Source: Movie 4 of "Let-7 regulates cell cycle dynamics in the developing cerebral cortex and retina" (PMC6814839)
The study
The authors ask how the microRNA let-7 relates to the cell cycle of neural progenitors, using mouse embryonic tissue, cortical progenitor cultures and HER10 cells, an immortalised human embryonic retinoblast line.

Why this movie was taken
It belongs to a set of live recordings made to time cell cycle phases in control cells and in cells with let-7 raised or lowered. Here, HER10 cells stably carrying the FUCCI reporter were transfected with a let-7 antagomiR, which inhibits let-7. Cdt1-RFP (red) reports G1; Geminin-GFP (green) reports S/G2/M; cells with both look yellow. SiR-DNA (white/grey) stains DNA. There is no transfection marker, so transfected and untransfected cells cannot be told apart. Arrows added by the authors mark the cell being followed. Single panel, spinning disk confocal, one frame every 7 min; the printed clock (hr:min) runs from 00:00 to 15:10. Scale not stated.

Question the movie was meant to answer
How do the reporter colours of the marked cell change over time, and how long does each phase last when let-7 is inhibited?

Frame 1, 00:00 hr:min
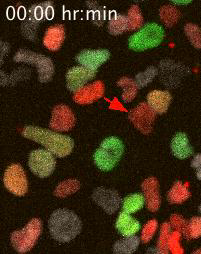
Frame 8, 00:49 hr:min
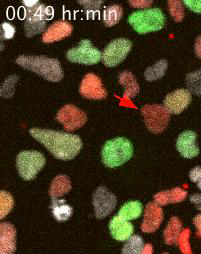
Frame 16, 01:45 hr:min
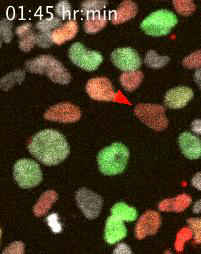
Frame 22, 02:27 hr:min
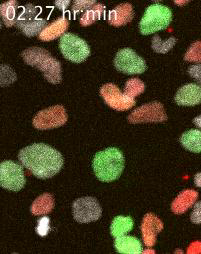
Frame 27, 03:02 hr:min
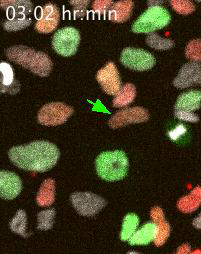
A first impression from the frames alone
A Geminin-high cell stays undivided and almost in place for the whole 15 h. Seen: the cell is Geminin-only at frame 1 and still Geminin-positive, with diffuse chromatin, at frame 131. It moves only about one nuclear width while its neighbours crawl past. Its nucleus grows somewhat and its Geminin stays high or rises. The marked cell needed about 7.5 h of Geminin dominance to reach mitosis, so this cell at least doubles that. Known: premature APC/C-Cdh1 activation during G2 exit destroys Geminin, so sustained Geminin argues against classical G2-to-senescence exit. Inference: a checkpoint-held G2, very slow S phase or a polyploid cell. Dye or light damage, or an effect of let-7 inhibition, are possible causes.

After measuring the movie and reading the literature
A bright green cell that never divides
One cell kept its "preparing to divide" colour for a whole 15-hour recording without dividing, which lies within the range the paper itself plots for such cells; whether it was slow, arrested or delayed by the DNA dye cannot be tested here.

The tests that would decide the cause cannot be run from these files: the recording ends before the cell's fate, there is no dye-free control, no damage marker and no total DNA measurement. What follows separates what is seen from what is inferred.

Seen, in one tracked cell: Geminin-GFP marks cells from S phase to division, and one notched nucleus in this let-7 antagomiR movie stays green and undivided for all 131 frames, 15.2 h. The track has no gap. Geminin climbs from 72 to 113, Cdt1 stays at background, the nucleus grows about 20%, and net displacement is 1.3 nuclear diameters. Its DNA stain is diffuse in every inspected frame, while the marked neighbour's mitosis is obvious in the same view. A second nucleus seems to behave alike, by eye.

The claim that this is exceptionally long is not supported. The reader compared it with 7.5 h; the authors count from first green and give 10.7 h for the marked cell. Figure 9E shows antagomiR cells (n=34) with mean 14.1 h and points to about 19.5 h, and controls (n=29) with mean 17.6 h and points to about 26.5 h. A lower bound of 15.2 h is within both. A cell chosen because it is green at both ends is bound to be a long one.

Several results cut the other way. Its Geminin is more than twice that of the marked cell before mitosis, and its nucleus is among the largest. With an assumed yellow stage it reaches about 18 h, near the top of the antagomiR points. In the let-7 mimic movie one nucleus pair stays green about 33 h, beyond the plotted mimic maximum. The single control movie showed no match, though a similar bright lobed nucleus divided there. So repeats stand at 1 of 2 FUCCI movies.

Inferred: an ordinary slow cell, perhaps delayed by dye. The cells had 1 uM SiR-DNA with verapamil, which in RPE1 and U2OS causes G2 delay or arrest. That was not tested in HER10. DNA signal at 1.3 times the marked cell gives no evidence of polyploidy, a weak test. A let-7 effect is unlikely, since the antagomiR shortens S/G2/M on average.

The description is right; the excitement is not. What remains open is whether undivided green cells were counted in Figure 9E, on which the passages read say nothing.

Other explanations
1. Checkpoint-held G2 (dye or light damage, replication stress), about 20%. For: high rising Geminin, large nucleus, known dye effect in other lines. Against: duration not outside the plotted range. Needed: gammaH2AX, p21, cyclin B1, longer recording; none available.
2. Polyploid or aneuploid cell with long S/G2, about 7%. For: large lobed nucleus; the one >30 h case in Movie 5 looks like a nucleus pair. Against: DNA signal only 1.3x the marked pre-mitotic cell, a weak single-section test; a lobed bright nucleus in the control movie divides (1 of 1).
3. Specific effect of let-7 inhibition, about 2%. For: no matching cell in the one control movie. Against: the antagomiR shortens S/G2/M on average; a longer case occurs with the mimic (1 pair). Transfection is unknown.
4. Artefact (tracking swap, saturation, undegradable reporter), about 1%. Against: unbroken track; Geminin rises before saturation becomes common and is lost after mitosis in other cells. Reporter degradation in this cell itself cannot be tested.
Sustained Geminin argues against completed Geminin-losing G2 exit during the recording only, not afterwards.

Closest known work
Nearest, opened: PMC5962532. Same: SiR-DNA at the same 1 uM (with verapamil in U2OS), live imaging, G2 delay or arrest. Differs: RPE1 and U2OS, cyclin B1 readout, DMSO controls. Left as new: only that one HER10-FUCCI cell shows a long undivided Geminin phase; the dye link is not shown here.
PMC6814839 (source, opened): same cells and reporter, Geminin+ times plotted to about 19.5 h (antagomiR), 26.5 h (control), 30.5 h (mimic); does not discuss this cell.
PMC10509460 (opened): SiR-DNA plus light causes anaphase bridges and DNA damage; about mitosis, not long S/G2.
PMC4202296 (abstract only): longer green phase in Fucci HeLa cells after radiation.
PMC5418196 (abstract only): G2 exit after damage with APC/C-Cdh1 degradation of mitotic inducers.

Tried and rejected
Sum-channel tracker jumped cells; replaced by green-channel tracker. Automatic tracks of the second green nucleus and of the marked cell broke, so the former is by eye and the latter's Geminin curve is not used. No saturation-free Geminin measurement. Polyploidy by integrated SiR-DNA: no clear excess, limited by one optical section and by dye loading in the first hours. Whole-image shift estimates were not used to correct movement because the cells themselves move. Literature searches on let-7 and on Geminin loss without mitosis found nothing closer.

